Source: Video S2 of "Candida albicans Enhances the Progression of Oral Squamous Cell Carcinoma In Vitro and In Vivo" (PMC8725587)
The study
The authors ask whether the yeast Candida albicans affects the development and progression of oral squamous cell carcinoma. They expose cultured oral cancer cells to live or heat-inactivated Candida or to zymosan (a yeast cell wall component), and also use mouse models.

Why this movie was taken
It is the live C. albicans condition of a cell migration assay; companion movies show untreated cells and cells with live C. parapsilosis. Human HSC-2 oral squamous carcinoma cells were grown to confluence around a 500 µm culture insert. The insert was removed, leaving a cell-free gap, and live C. albicans was added at one fungal cell per 400 tumor cells. Single panel, grey transmitted-light images from a CytoSMART Lux2 time-lapse microscope; no fluorescent marker is described. The printed clock runs from 0 to 23 h 20 min. The frame interval is not stated. Scale bar 200 µm.

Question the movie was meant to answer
How do the HSC-2 cells move and behave, in the cell layer and at the gap, over about a day with live C. albicans, compared with untreated cells?

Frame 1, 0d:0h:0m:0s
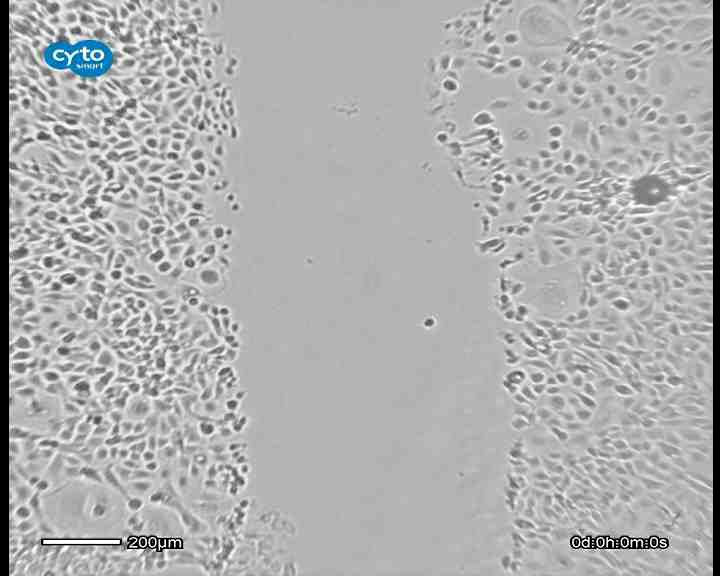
HSC-2 cells are epithelial cancer cells that grow as an adherent sheet, held to each other by junctions and to the substrate by focal adhesions. When a barrier is lifted, cells at a free edge normally polarise, extend actin-driven lamellipodia and pull on the substrate, while those behind follow, either as a sheet or, if junctions loosen, as individuals. The second organism, live *C. albicans*, is added at only one per 400 tumor cells, but it can divide, and in warm serum-containing medium it typically switches to hyphae that adhere to epithelial cells, invade them and release the toxin candidalysin. The assay asks whether such contact changes tumor cell migration, so gap closure and the behaviour of the layer both matter.

At time zero the two sheets face each other across roughly 500–700 µm of nearly empty substrate. The margins still follow the insert, with many small, compact cells and no obvious broad lamellipodia, so migration has not visibly begun. The left sheet is densely packed; the right is looser near its upper margin. A few very large, flat cells, possibly polyploid, sit among the small ones. Two spots in the right sheet are already crowded, one with a dark, beaded core and one at a small bubble, with neighbouring cells pointing toward it. They could hold small groups of fungal cells, but no hypha is resolved, and the untreated sheet also contains granular clumps.

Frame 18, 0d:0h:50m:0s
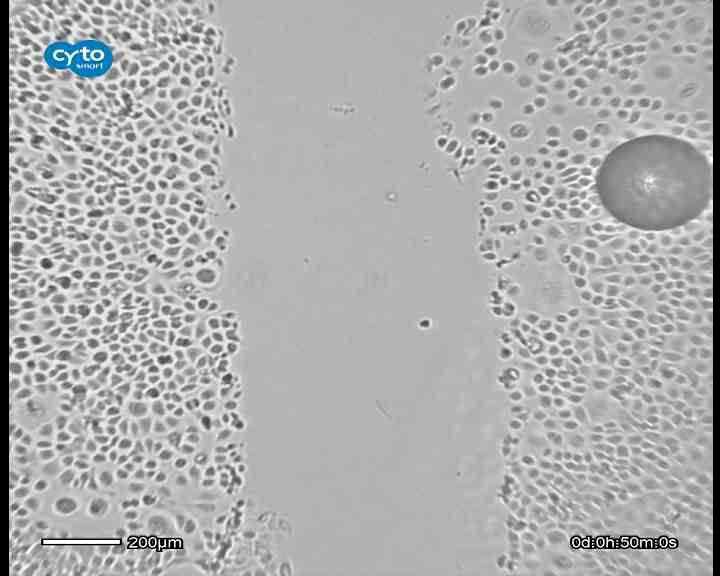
The HSC-2 cells are pulling in and rounding up rather than migrating. Across both sheets, angular and often elongated cells become shorter, rounder and more evenly spaced, with clearer borders. Beside the upper part of the right margin, a group joined by thin, stretched processes loses them and ends as a cluster of rounded bodies. The change builds gradually over the 50 minutes, which suits actomyosin contraction with partial loss of spreading, probably a response to insert removal, fresh medium and changing temperature. A focus shift as the dish warms could exaggerate it.

*Candida* is not needed to explain it: with one fungal cell per 400 tumor cells, early contact should be local, yet the change is field-wide, and the untreated sheets in the companion movie round up in the same way over the same 50 minutes. A filament roughly 50 µm long in the gap was absent earlier; it more likely drifted in than grew there, and its identity is uncertain.

Neither front has measurably advanced. The expanding dark disc is probably a gas bubble, hiding the cells beneath it, including those that pointed toward its site from the start.

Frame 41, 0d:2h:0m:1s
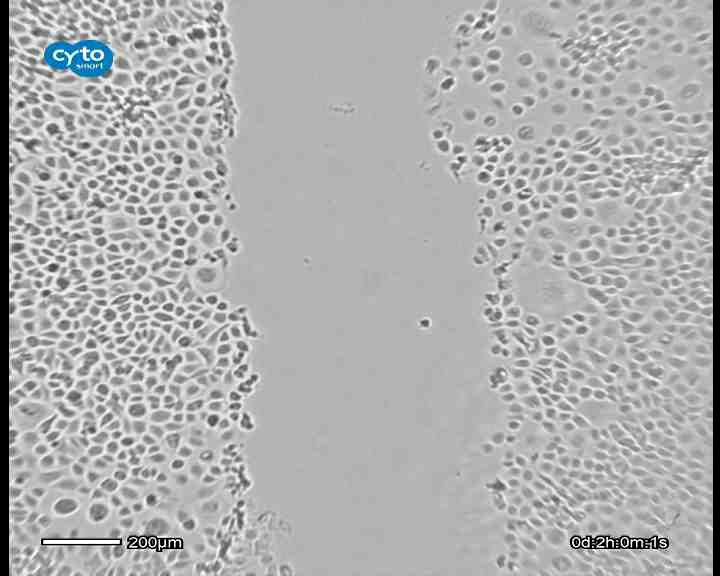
The HSC-2 sheets have begun a slow, uneven advance. Stretches of both margins now lie roughly 20-40 µm further into the gap, whereas the upper right margin has hardly moved. The leading cells remain in compact clumps with no broad lamellipodia visible, so pushing and pulling within the sheet may contribute as much as crawling. The gap has narrowed at about 30 µm/h, against about 50 µm/h in the untreated companion movie. The earlier rounding is partly reversing: the large cell at the left margin flattens and pales, as expected if it is re-spreading.

Three patches of small, crowded, refractile bodies stand out, one where the dark disc lay. The two on the right lie where spots were already crowded at the start, so the bubble, which left between 1 h 15 and 1 h 25, did not create them. Early *C. albicans* microcolonies are the likeliest explanation: with over a thousand tumor cells in view, one fungal cell per 400 predicts a few founders, and beaded bodies suit short fungal chains among the cells. Filaments are not yet resolved. Surrounding tumor cells show no consistent net inward movement so far, so cells pointing at a patch are not evidence that it pulls on them.

The filament in the gap has gone, so it was not firmly attached.

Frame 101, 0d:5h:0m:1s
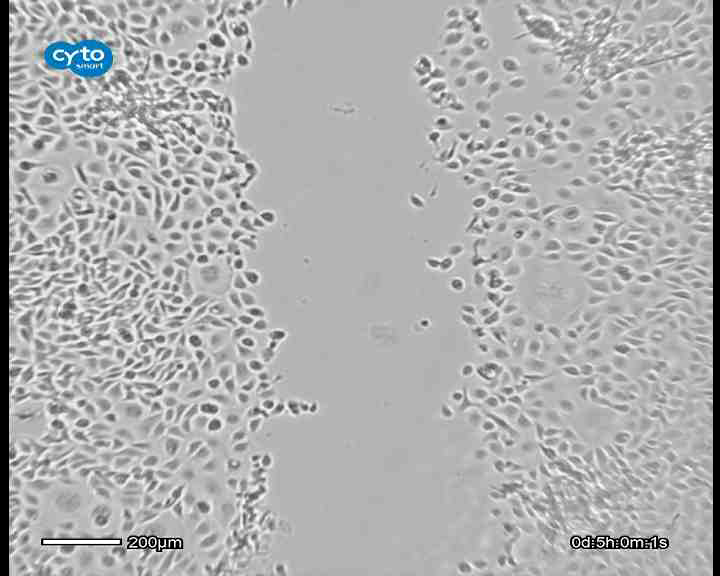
The HSC-2 cells are now drawn toward discrete fungal foci and the sheets are starting to break up at their margins. The three crowded patches keep enlarging, and a fourth becomes obvious in the lower right sheet from about 2 h 30. Tumor cells 100-300 µm away drift toward them at about 5-10 µm/h on average, whereas cells around other points in the layer, and in the untreated companion movie, do not. Thinned areas with large flat cells open nearby. Cells could be pulled through intact junctions or crawl toward the foci; the movement alone does not separate these.

Hyphae of *C. albicans* probably cause it. From about 4 h 45 a straight, thin filament over 100 µm long projects from the upper right patch, so some of the "spindle-shaped" bodies around the patches are fungal. Spindle shape by itself is no *Candida* effect, because untreated cells elongate too by now.

Both fronts advance unevenly, and the gap is still about 430 µm wide when the untreated one has narrowed to about 170 µm. A file of cells leaves the lower left margin, its tip moving roughly 50–60 µm/h after 3 h, and several cells leave the right margin singly or in pairs. Some untreated cells do the same, so such exits reflect active crawling and need no fungal trigger; EMT cannot be inferred from shape alone.

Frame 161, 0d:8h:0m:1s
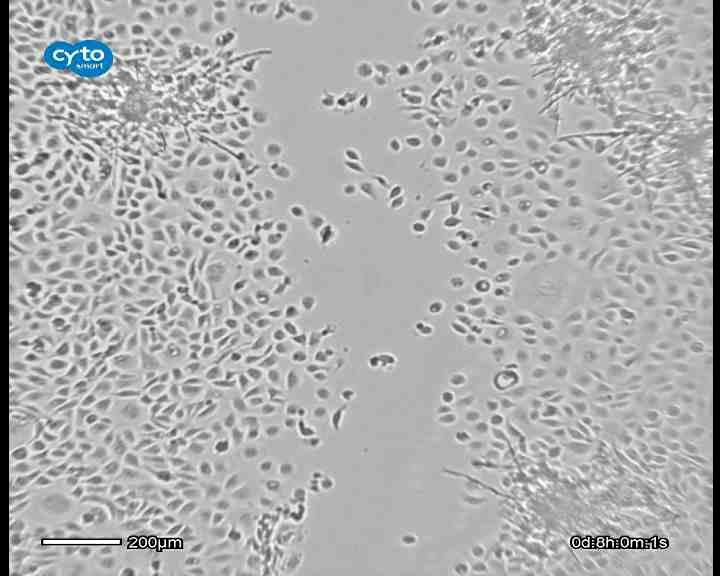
*C. albicans* is now unmistakable as hyphal microcolonies. All four patches develop dense, granular cores, and straight filaments project from them, distinct at the upper left and lower right colonies by about 6 h. Tips pointing into the gap from these two colonies advance roughly 40-60 µm/h, as expected of polarised growth by tip wall synthesis. Tumor cells keep converging on the colonies at about 6-9 µm/h and stay crowded around the cores; adhesion to hyphae, pulling or attraction could hold them there, but killing cannot be judged.

The HSC-2 fronts also advance faster and more loosely than before. The left middle margin moves about 100-150 µm, easing the crowding behind it, while single cells and small groups, some elongated, scatter into the gap and begin to bridge its upper half. Many emerge far from any hypha, so contact alone cannot explain their release. Nor is this faster migration than normal: in the untreated companion movie the gap is sealed by about 6-7 h by a dense layer, while here it is still roughly 150-370 µm wide. Individual cells move about as fast in both, near 30 µm/h, so what is missing is net, collective filling of the gap.

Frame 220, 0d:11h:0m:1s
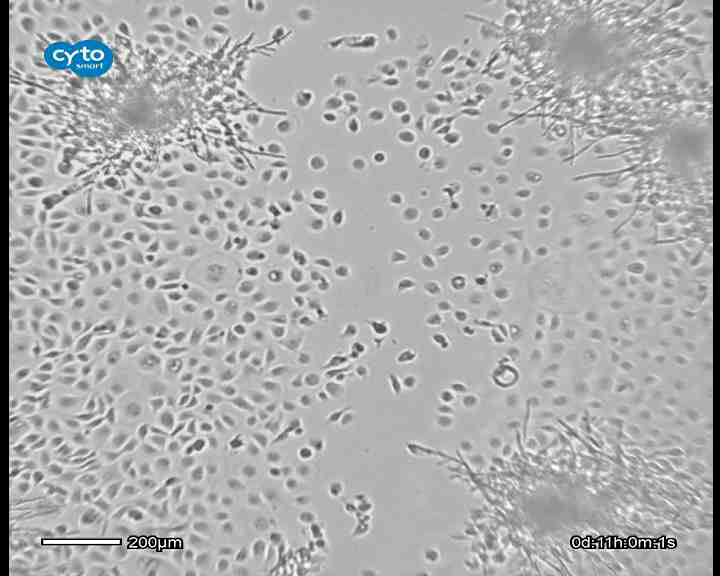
*C. albicans* is now building thick colonies as well as extending outward. All four cores become dense, smooth domes, as expected when hyphae branch and stack above the focal plane. Radiating filaments multiply, but the lower right tip facing the gap advances only about 35-40 µm/h, and bending or growth out of focus could lower that figure. From about 9 h 30, filaments also enter at the lower left edge, probably from a fifth colony outside the field.

The HSC-2 cells close the gap mainly by dispersing. At mid-height it shrinks from roughly 370 to 160 µm as single cells and small groups from both sides intermingle. The sheet behind thins sharply: cell density in the left sheet, away from the colonies, falls by about a third in these three hours, while the untreated layer keeps its density after sealing its gap. Spreading into the gap and continued drift toward the colonies account for part of this loss; detachment or death may add to it. A spindle-shaped cell reaches the lower right hyphal tip near 10 h 30 and probably adheres there. Cells elsewhere remain free and mobile, with no obvious mass lysis. Compared with the untreated field, the layer under *Candida* fails to replenish itself as it spreads.

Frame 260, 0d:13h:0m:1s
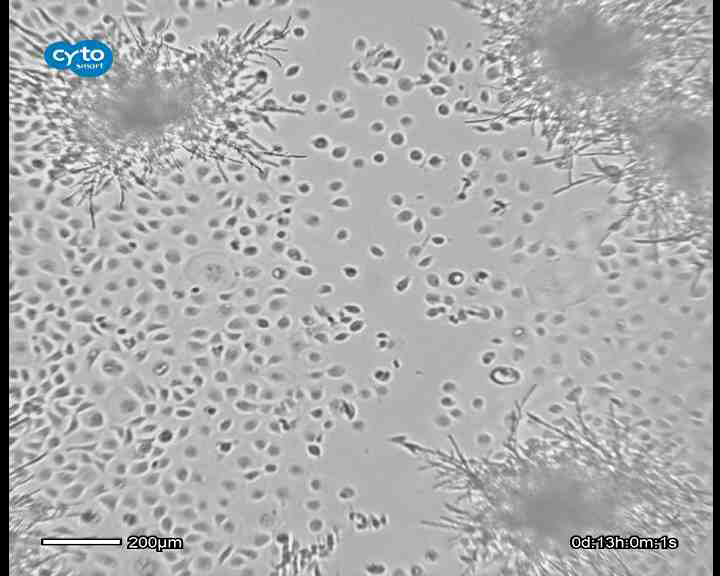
*C. albicans* now puts more of its visible growth into thickening than into reach. All four domes broaden as hyphae probably branch and stack, while tracked tips at the lower right and upper left colonies advance only about 20-30 µm/h, down from 35-60. Growth out of the focal plane could account for this; nutrient depletion or acidification around a larger fungal mass is a guess. Filaments at the lower left edge lengthen and multiply, supporting a fifth colony outside the field.

The HSC-2 cells keep crawling, but the gap closes little further as a front. At mid-height single cells occupy the middle, while the lower half stays roughly 200 µm wide. Small groups form and loosen within the gap, which supports weak, changeable cell-cell adhesion. Below the upper left colony, cells remain separate and well spread close to hyphal tips, so proximity does not cause rapid rounding or lysis. Cells beneath the domes are hidden, and their survival cannot be judged.

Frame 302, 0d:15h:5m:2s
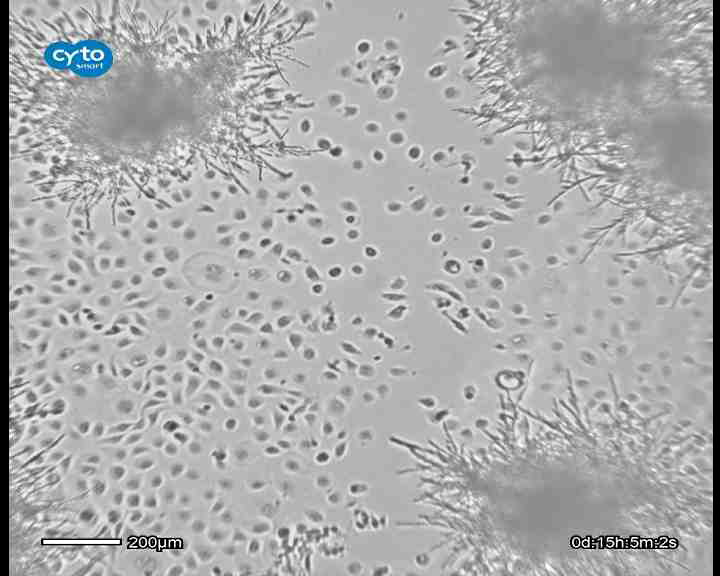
*C. albicans* keeps adding biomass while its outward reach stalls in places. All four domes broaden and the two right-hand ones almost merge, yet the lower right tip facing the gap and the lowest tip of the upper left colony move no more than about 10-20 µm in two hours. Hyphae on the flank of the right colonies and at the lower left edge still extend, so the arrest is local. Stalled tips may be crowded, starved or growing upward out of focus; branches behind them probably supply the thickening.

The HSC-2 cells keep moving without closing the lower gap, still roughly 200 µm wide. More cells become spindle-shaped: a mid-gap group beside the right margin elongates, and lower left cells curve around a large flat cell in a thinned area. This favours individual crawling with weak cohesion over sheet advance, though shape cannot establish EMT. Separate cells persist near hyphal tips without clear mass lysis. Some gap cells are compact and dark, which could mean stress or just weak spreading.

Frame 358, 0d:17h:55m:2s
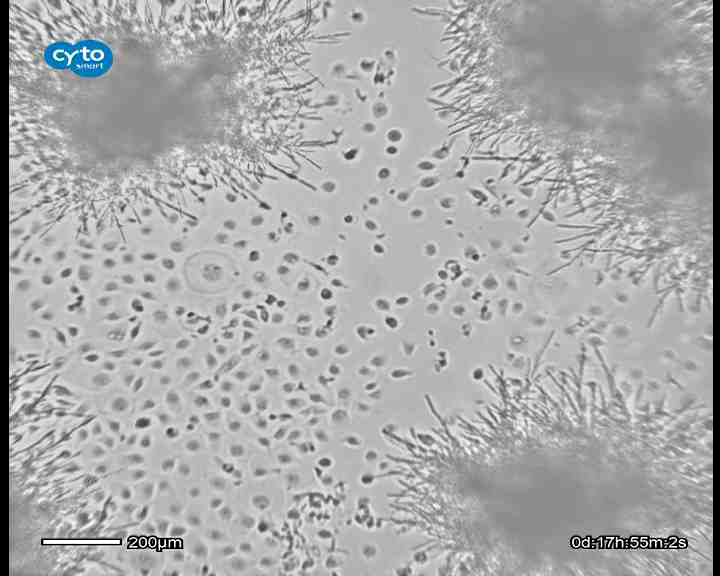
*C. albicans* still adds biomass in its four domes, but outward growth has partly resumed, so the stall at 15 h was local and temporary. Filaments at the lower left edge and on the gap-facing flank of the upper right colony gain roughly 50-100 µm in under three hours, while the lower right front beside the gap creeps only about 10-20 µm. The fungus is also starting anew inside the left sheet: a dark bead with a short stalk near 16 h becomes a forked, branching cluster by about 17 h 30, as expected of a young hyphal microcolony. Other small, dark, beaded clusters in the sheet and gap may be similar, though some could be cell fragments. Shed fungal cells or late-germinating yeasts could have seeded them.

HSC-2 cells lose part of their spindle shape: the curving lower left cells and the elongated mid-gap group become short and compact. Elongation was therefore reversible, which argues against reading it as stable EMT. Cells rearrange at undiminished speed, but the mid-gap stays open by about 150-200 µm.

A ring-shaped refractile body beside the lower right colony is touched by hyphal tips from the start of this interval, then shrinks and vanishes as filaments grow past it on both sides, which suits collapse or engulfment among the hyphae. Most other cells remain intact, so any death is scattered.

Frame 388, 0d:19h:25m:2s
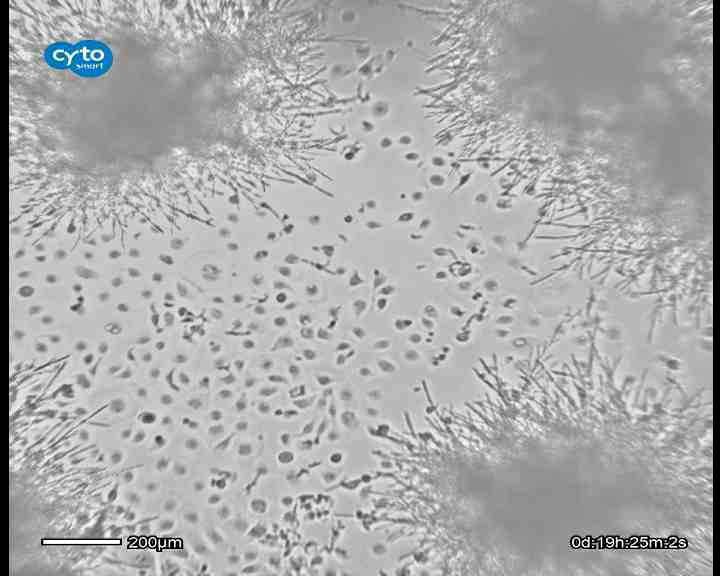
*C. albicans* is now colonising the sheet from within as well as from its edges. The branched cluster in the left sheet sends out longer forks, and straight or branched filaments about 40-50 µm long appear at several other places among the tumor cells and beside the mid-gap, so many of the dark, beaded clusters are young microcolonies. Older hyphae around the field also advance, with several tips gaining roughly 35-50 µm in 90 minutes. Branched filaments from the lower right colony now nearly meet those above, probably confining the right-hand cells between them.

The HSC-2 cells narrow the mid-gap again by individual movement. Scattered cells now occupy its left side, including a loose group that stays dark and compact for about an hour, then becomes elongated or triangular with thin processes by 19 h 10 to 19 h 25. The open space there shrinks from about 150 to 80 µm, though a pocket beside the lower right colony stays empty. This late spreading shows that compaction was not always terminal stress.

The very large flat cell in the left sheet keeps its nuclear region while its broad rim fades after about 18 h 55. The rim fades at an unchanged radius, which suits edge thinning or a change of focus better than retraction. There is no mass lysis.

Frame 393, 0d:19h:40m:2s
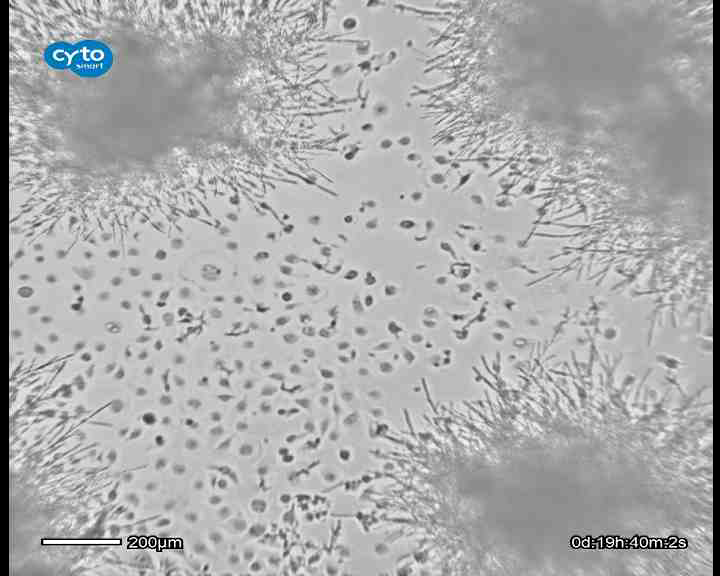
The HSC-2 cells in the mid-gap reverse their recent spreading. The loose group that was triangular and branched at 19 h 25 is compact and dark again by 19 h 30 to 19 h 35 and stays separated. Contraction and retraction of thin protrusions could act this fast, but a small focus change may exaggerate it. The gap does not measurably close.

A passing shadow, probably a bubble or floating fungal aggregate, briefly covers parts of the left sheet. Cells there reappear essentially in place. Along its edge, altered lighting reveals broad, thin margins around bodies that otherwise look small, so some "compact", separate cells are probably flatter and closer to neighbours than they appear. The giant flat cell's rim is faintly visible again at its former radius, so the cell had not retracted and the fading was largely optical.

*C. albicans* tips at the lower left, upper left and upper right gain roughly 10-15 µm, and the young filament clusters within the sheet keep their branched form, consistent with continued polarised growth. No new lysis is evident.

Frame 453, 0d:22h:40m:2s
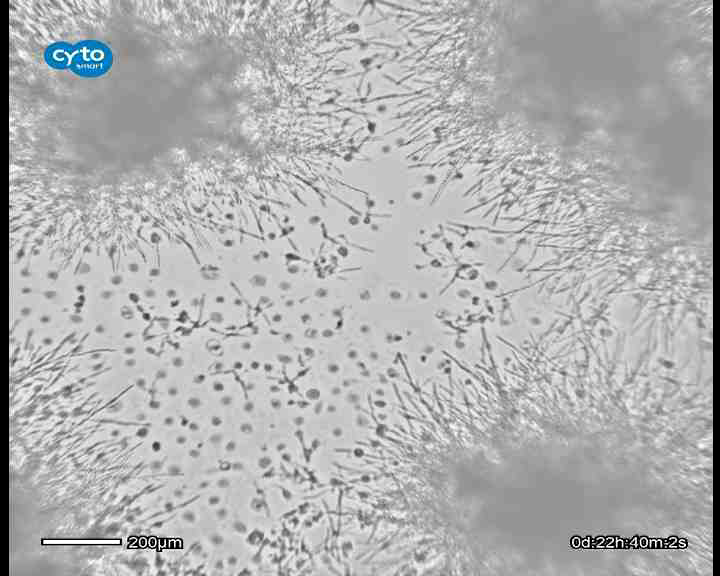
*C. albicans* spreads from the microcolonies inside the sheet into a loose network. Branched, straight-sided filaments extend from several small clusters among the HSC-2 cells and on both sides of the mid-gap, lengthening progressively, and neighbouring clusters in the left sheet begin to join. Cells shed from the large colonies may have seeded them, though late-germinating yeasts are possible. Older hyphae gain roughly 50-130 µm in three hours, interweaving across the upper gap and between the right-hand colonies.

The HSC-2 cells lose their remaining spindle shapes and become rounder, and they stop crawling gradually. Median speed falls from about 15 µm/h at 19 h 40 to under 10 µm/h by 20 h 40, and from about 21 h 20 fewer than one in ten still moves clearly. The gap does not close, and its upper middle empties. Untreated cells also slow after about 15 h, but in a packed layer where neighbours block them; these cells have free space around them, so crowding cannot explain their arrest. Loss of traction suits nutrient depletion, acidification or candidalysin injury, but these are guesses. Some pale discs could be nuclei of dying or dead cells; without a viability marker, arrest and death cannot be separated.

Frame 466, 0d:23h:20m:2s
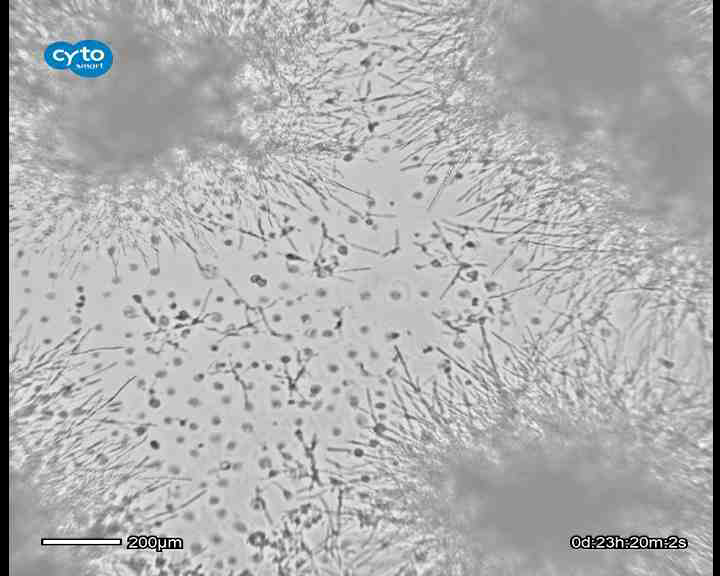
At least one HSC-2 cell is apparently still dividing, so the near-stationary layer cannot be read as uniformly dead. Between the upper left colony and the young microcolonies, a pale, flat cell darkens by 22 h 50, becomes a sharp refractile sphere by 23 h, and shows two similar lobes at 23 h 20. This timing suits mitotic rounding followed by cytokinesis; apoptotic blebbing is less likely, but separation is not followed. Some pale discs I suggested were nuclei of dying cells may therefore belong to living, thinly spread cells. Most neighbours barely move, and the gap stays open.

*C. albicans* tips at the left-hand colonies gain roughly 20-30 µm in 40 minutes, and several now meet tumor cells, including the giant flat cell, whose nuclear region one hypha reaches. These cells do not visibly lyse; adhesion or invasion cannot be resolved, and in other epithelial cells hyphae can cross a host cell without breaching its membrane (PMC9246882). A bent filament about 60 µm long appears in the gap at 22 h 50, turns, then stays, showing that fungal pieces can drift in and settle, which supports secondary seeding. The untreated companion movie, which runs to about 17 h, shows an intact dense layer long after its gap is sealed, so sparse, halted cells beside an open gap are particular to the fungal condition in these fields.

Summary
HSC-2 cells crawl on actin-driven protrusions and cohere through junctions. *C. albicans* hyphae extend at their tips and branch. The tumor cells first rounded, as untreated cells do, then their fronts advanced unevenly from about 2 h. Crowded foci, two of them visible from the start, proved to be fungal microcolonies, with filaments resolved from about 5 h. From 2 h, tumor cells around them drifted inward at about 5–10 µm/h. Between 5 and 11 h, single cells and small groups dispersed into the gap, narrowing it at mid-height from roughly 370 to 160 µm between 8 and 11 h, while the left sheet lost about a third of its density. Four colonies became thick domes, a fifth entered from the lower left, and tips advanced at up to 40–60 µm/h before slowing unevenly. Cells repeatedly elongated and compacted between 13 and 20 h without closing the gap. New filament clusters grew inside the layer from about 17 h 30. The HSC-2 cells slowed from about 19 h 30 and had mostly stopped by 21 h 20. By 23 h 20, sparse tumor cells lay among nearly converging hyphae, though one was apparently dividing.

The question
With live *C. albicans*, HSC-2 cells fail to seal the gap in 23 h. Untreated cells seal theirs by about 6–7 h with a dense layer, and cells with *C. parapsilosis* largely do so by about 8–9 h. The slower closure shows already in the first 5 h. It is not slow crawling: individual cells move near 30 µm/h in both the untreated and *C. albicans* fields at 5–9 h. What differs is direction and density: cells drift toward colonies, the layer thins, and cells enter the gap as loosely connected individuals (5 h, 11 h). Untreated cells also round, elongate and send out single leaders, so those shapes are not *Candida* effects. These fields therefore give no sign that live *C. albicans* speeds migration. Each condition is one field, and late gap width is a poor readout because hyphae occupy the space and hide cells. Shape alone does not establish EMT or invasiveness.

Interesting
1. Tumor cells drift toward fungal colonies from about 2 h, before large domes form, and some move away from the gap to do so. I am fairly sure of the drift, unsure whether cells are pulled through junctions, stick to hyphae or follow a signal. Label junctions and nuclei, cut the sheet beside a colony, and compare yeast-locked or adhesion-deficient strains.

2. Tumor cells not visibly touching hyphae also round and stop between about 19 h 30 and 21 h 20, with free space around them. A diffusible cause is plausible: acidification, glucose depletion or candidalysin. I am fairly sure of the arrest, unsure of its cause. Measure pH and glucose, add a viability dye, replace the medium, and compare an *ece1*Δ mutant, which lacks candidalysin. One cell still appears to divide at 23 h 20, so motility may fail before the cell cycle does.

3. Small hyphal clusters arise inside the cell layer late, one followed from about 16 h and branched by 17 h 30. Older colonies may shed yeast or fragments that seed new sites; late germination is the alternative. I am fairly confident that these are new microcolonies, but not of their origin. Mix two differently fluorescent strains, or wash away floating fungus and track founders.

